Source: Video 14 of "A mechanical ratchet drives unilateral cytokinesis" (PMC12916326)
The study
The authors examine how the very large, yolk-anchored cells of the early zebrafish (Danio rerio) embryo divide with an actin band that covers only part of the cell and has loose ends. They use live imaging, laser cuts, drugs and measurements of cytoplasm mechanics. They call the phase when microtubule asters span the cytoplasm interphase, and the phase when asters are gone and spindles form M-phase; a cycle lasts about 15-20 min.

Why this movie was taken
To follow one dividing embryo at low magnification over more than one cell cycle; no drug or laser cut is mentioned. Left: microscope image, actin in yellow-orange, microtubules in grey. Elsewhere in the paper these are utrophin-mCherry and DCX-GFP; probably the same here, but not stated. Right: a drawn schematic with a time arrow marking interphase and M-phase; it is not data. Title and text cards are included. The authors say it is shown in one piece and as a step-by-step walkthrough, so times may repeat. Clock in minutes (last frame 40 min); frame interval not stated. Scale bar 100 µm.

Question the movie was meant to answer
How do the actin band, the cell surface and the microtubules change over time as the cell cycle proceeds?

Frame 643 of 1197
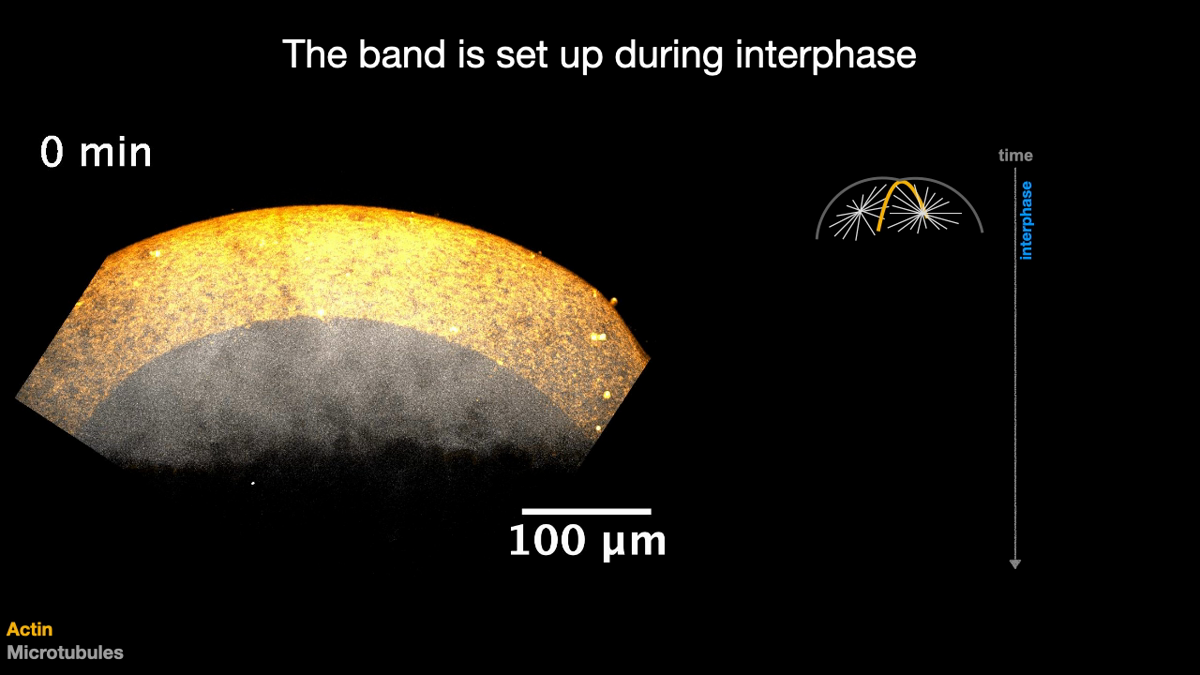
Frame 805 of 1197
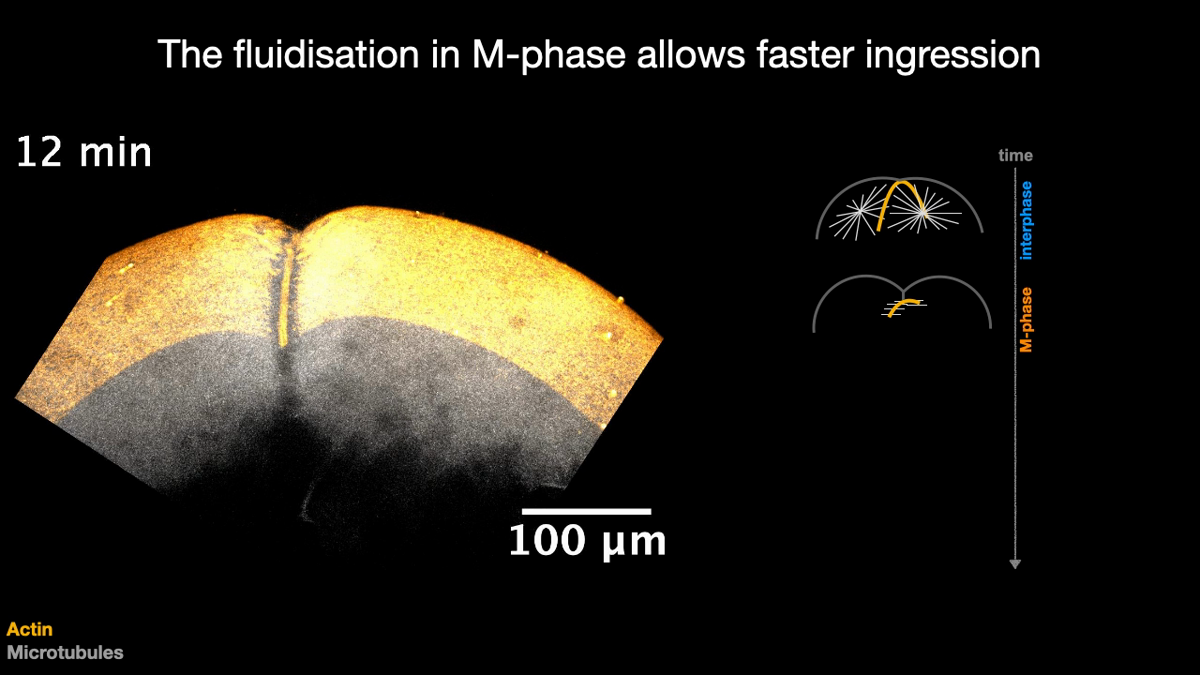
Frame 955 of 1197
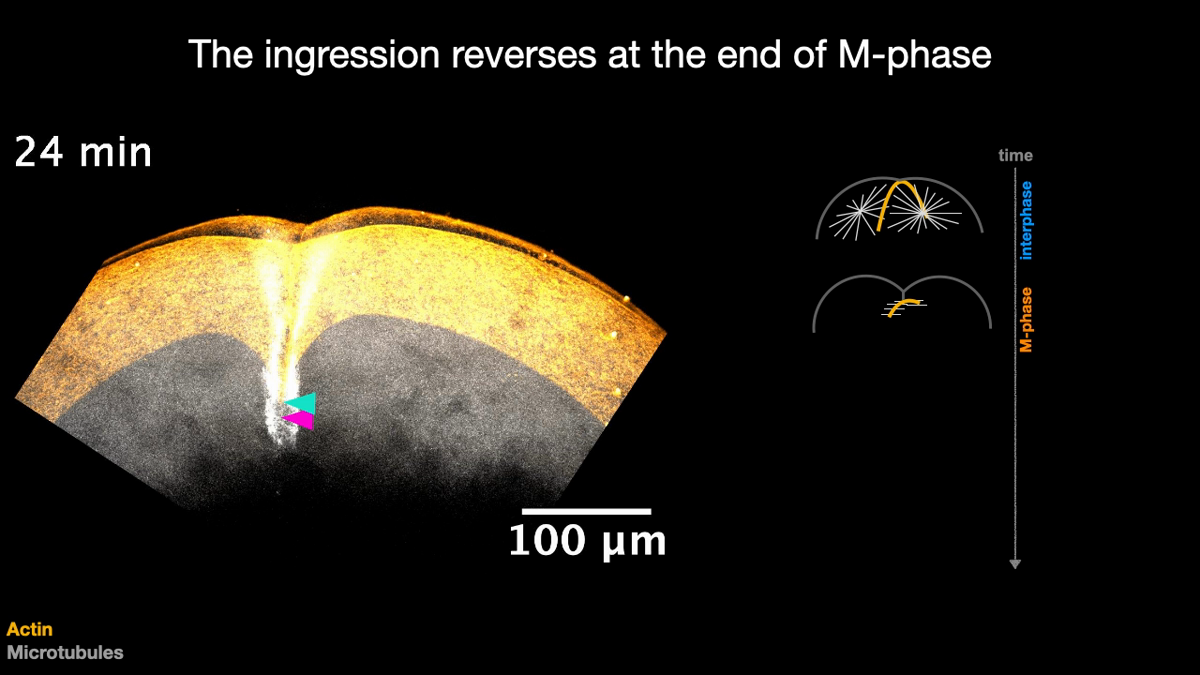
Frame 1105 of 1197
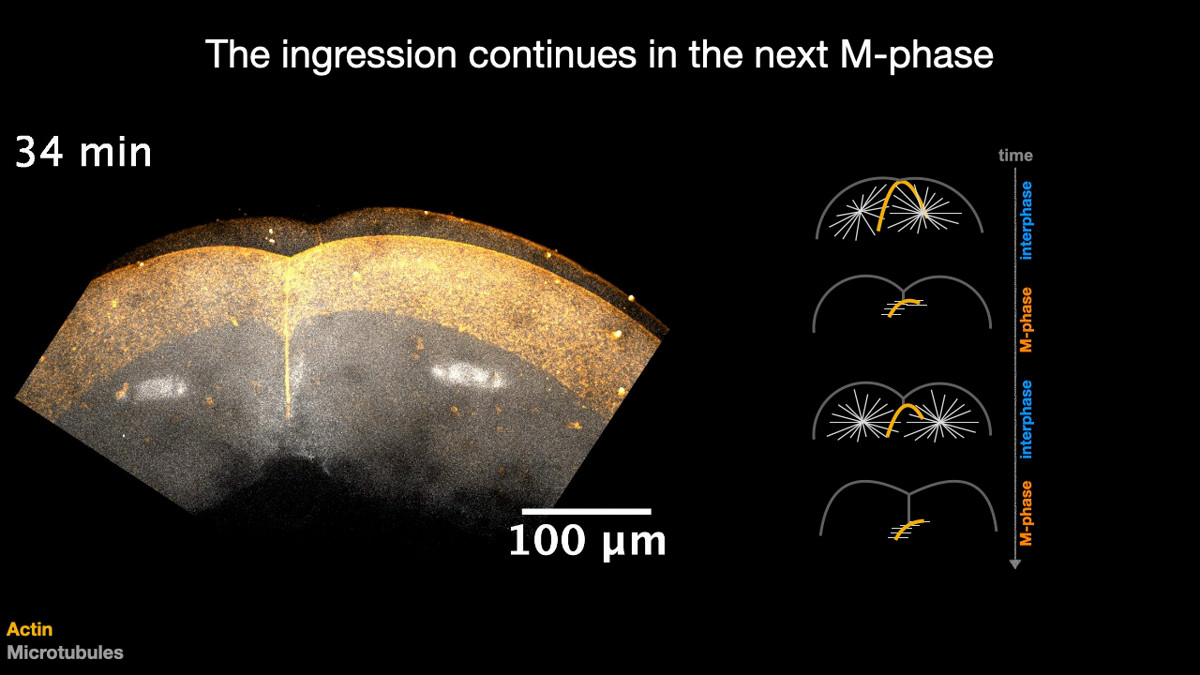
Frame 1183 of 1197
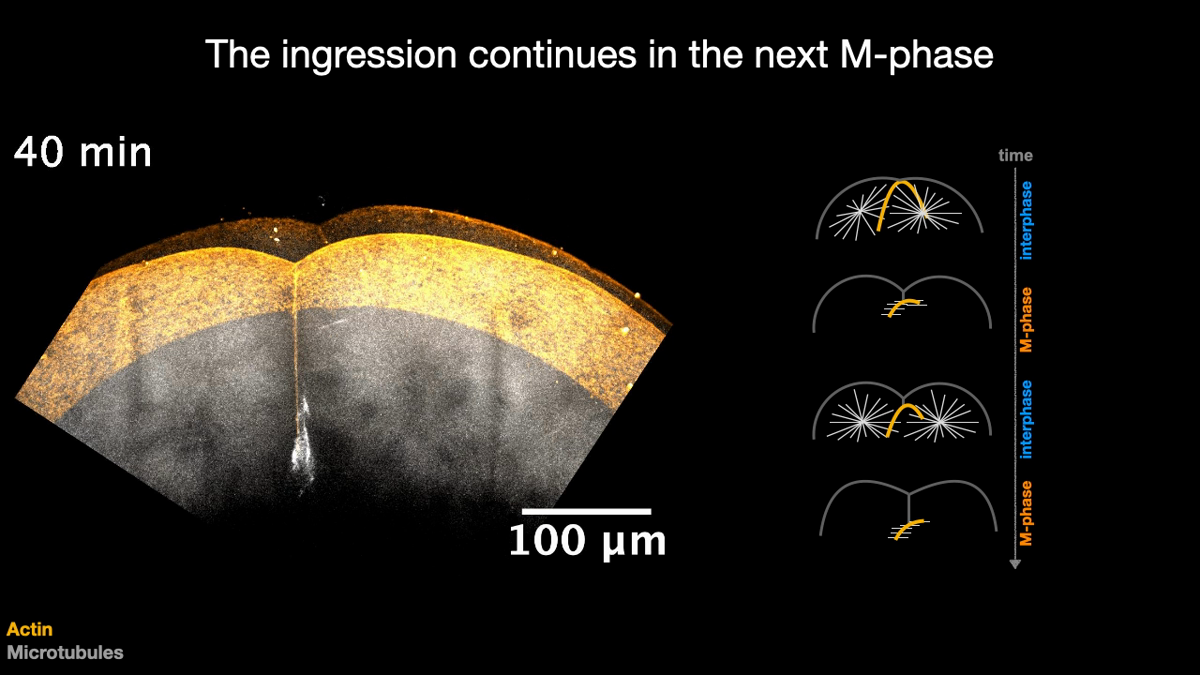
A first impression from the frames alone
The second advance proceeds while the band's actin dims and a microtubule spearhead extends ahead of it. From 34 to 40 min the furrow actin is a thin, dim line, yet the tip keeps moving inward. Microtubules gather around and clearly ahead of the actin tip, nearly to the yolk boundary, and travel with it. In the first advance the band was strong and the microtubules lined the whole furrow. Late ingression may therefore depend less on band contraction and more on membrane delivery or on daughters zipping together. Zebrafish furrow microtubules have been suggested to support local exocytosis (PMC2686166); the handover itself is inference.

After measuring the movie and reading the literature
Late furrow deepens while its actin line fades
In the one zebrafish embryo filmed, the cleavage furrow deepens about 41 µm in its second advance while its actin line fades by more than half and furrow microtubules gather near the tip, but what drives the deepening was not tested.

The test that would decide the cause, cutting the band or blocking myosin, membrane delivery or adhesion at 34-38 min, cannot be run on this movie. Everything below is one second advance in one embryo, from a merged, partly clipped projection.

A zebrafish egg is too large to be cut in one cell cycle. The first furrow advances, slips back, stalls, and advances again in the next M-phase. The question was whether that second advance happens while the actin band fades and microtubules lead it.

The advance is real. The tip moves about 41 µm between 31 and 39.5 min at 4.4 µm/min, against 7.1 in the first M-phase and about zero in the stall. The right surface and nearby cytoplasm barely move, which argues against whole-cell rounding, but the left surface and yolk-edge readings were noisy and the flow test had no positive control.

The fading is real as displayed. Line contrast falls 60-75% by 36 min, the cortex 20-30%, and the line recovers less. The claimed contrast with a strong first band cannot be tested, because microtubule overlay hides actin in the first advance.

The spearhead is half right. Microtubules reached 18-29 µm beyond the actin tip in the first advance and 9-24 µm late in the second, so a lead is not new. The array spanned 61-100 µm behind the tip during the first advance and 13-37 µm late in the second, but it had already shrunk to 27-34 µm at 24-25 min as the first furrow slipped back. This resembles the distal enrichment of the furrow microtubule array in fixed embryos (PMC2686166), though distal there means along the furrow.

The first reader did not mention that the V-shaped groove flattens between about 30 and 37 min. Two bright flanks becoming one thin line would by itself dim a projection. It also fits daughters pressed or joined together, but adhesion was not imaged.

The best reading, not proven, is ordinary furrow maturation: M-phase loss of cortical actin, which the paper reports, groove closure, and perhaps real thinning. The tip is slowest as the line reaches its dimmest, which fits contraction. Against a simple reading, it keeps advancing while asters return at about 39 min. A handover to membrane delivery or zipping stays possible, at 12-15%.

The paper shows the renewed advance in this movie and in Fig 4b; I found no discussion of late band dimming or the tip cluster. None of three other movies viewed is an unperturbed side view of a second advance.

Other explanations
1. Handover: late deepening relies less on contraction and more on membrane delivery or zipping (about 15%). FOR: advance with a dim band, without reversal at the end; groove closes; exocytosis by furrow microtubules has been suggested. AGAINST: no membrane, adhesion or myosin signal and no perturbation; the advance is slower than the first, which weaker contraction explains as well; maturation is described as myosin II-dependent; the microtubule lead is the same in both advances.
2. Band partly outside the imaged volume, or display effect (about 30% as a contributor, 10% as the whole cause). FOR: a second contour appears from about 22 min, so sample shape or position changed relative to the stack; merged, clipped projection. AGAINST: dimming is gradual over 32-36 min with no step, and the cortex keeps 70-80%.
3. Bulk rounding moves the tip (under 10%). AGAINST: right outer surface within 7 px, flow near zero in the two patches beside the furrow. Counter-readings: the left surface detection moved 250 to 272 px at 36 min and back, in a dim strip where the threshold is unsafe; the farthest patch gave -7 µm, opposite to the tip; yolk-edge readings scatter widely. No positive control for flow.
4. The tip is the band's loose end growing down the side (about 20%). FOR: the authors view band ends in side-mounted embryos; band length rises late (S5f,g). AGAINST: they call this movement ingression, and the line lies inside the near cortical contour.
5. Bleaching (under 5%). AGAINST: the cortex recovers to 113-115 by 40 min.
Percentages for contributors overlap and need not sum to 100.

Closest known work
Nearest: PMC2686166 (opened, passages): the furrow microtubule array tilts and becomes enriched distally during maturation, then disassembles; maturation is myosin II-dependent with adhesion components moving to the furrow; exocytosis is cited as a suggestion. Differs: fixed, animal-view data, where 'distal' is along the furrow, not inward.
PMC12916326 (opened; source): same renewed advance and cortical dimming; does not measure late band actin or tip microtubules.
PMC3630083 (opened, passages): β-catenin at mature wild-type furrows; no tip tracking.
PMC12979205 (opened, passages): cytoplasm is partitioned before membrane ingression; not about the late tip.
PMC7349700 (title and abstract only): unilateral furrows in multinucleate Dictyostelium.
What is left as new: in one live embryo, a measured second advance of about 41 µm while the displayed band contrast falls more than the cortex, and groove closure over the same minutes. A 1998 paper on furrow microtubules and blastomere cohesion is a lead from memory only, not found by my searches.

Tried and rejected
Comparing band strength between advances: rejected, overlay and clipping distort R-B in the first. Tip at frame 499 (451) was a tracking failure, set to 503 by eye; detections at 39.5 and 40 min disagree (524, 515). Yolk edge under the furrow seemed to recede with the tip, but it follows the microtubule signal; off-furrow edges show no consistent shift. Microtubule confinement as a second-advance novelty: weakened, since it is already 27-34 µm at 24-25 min. An earlier draft gave the first-advance rear extent as 53-100 µm; the correct range is 61-100. Videos 1 and 5 end before a second advance; Video 7 reaches later cycles but under taxol and from above. In Video 5 cortical actin dims at about 17-23 min and microtubules cluster around band pieces, by eye only.

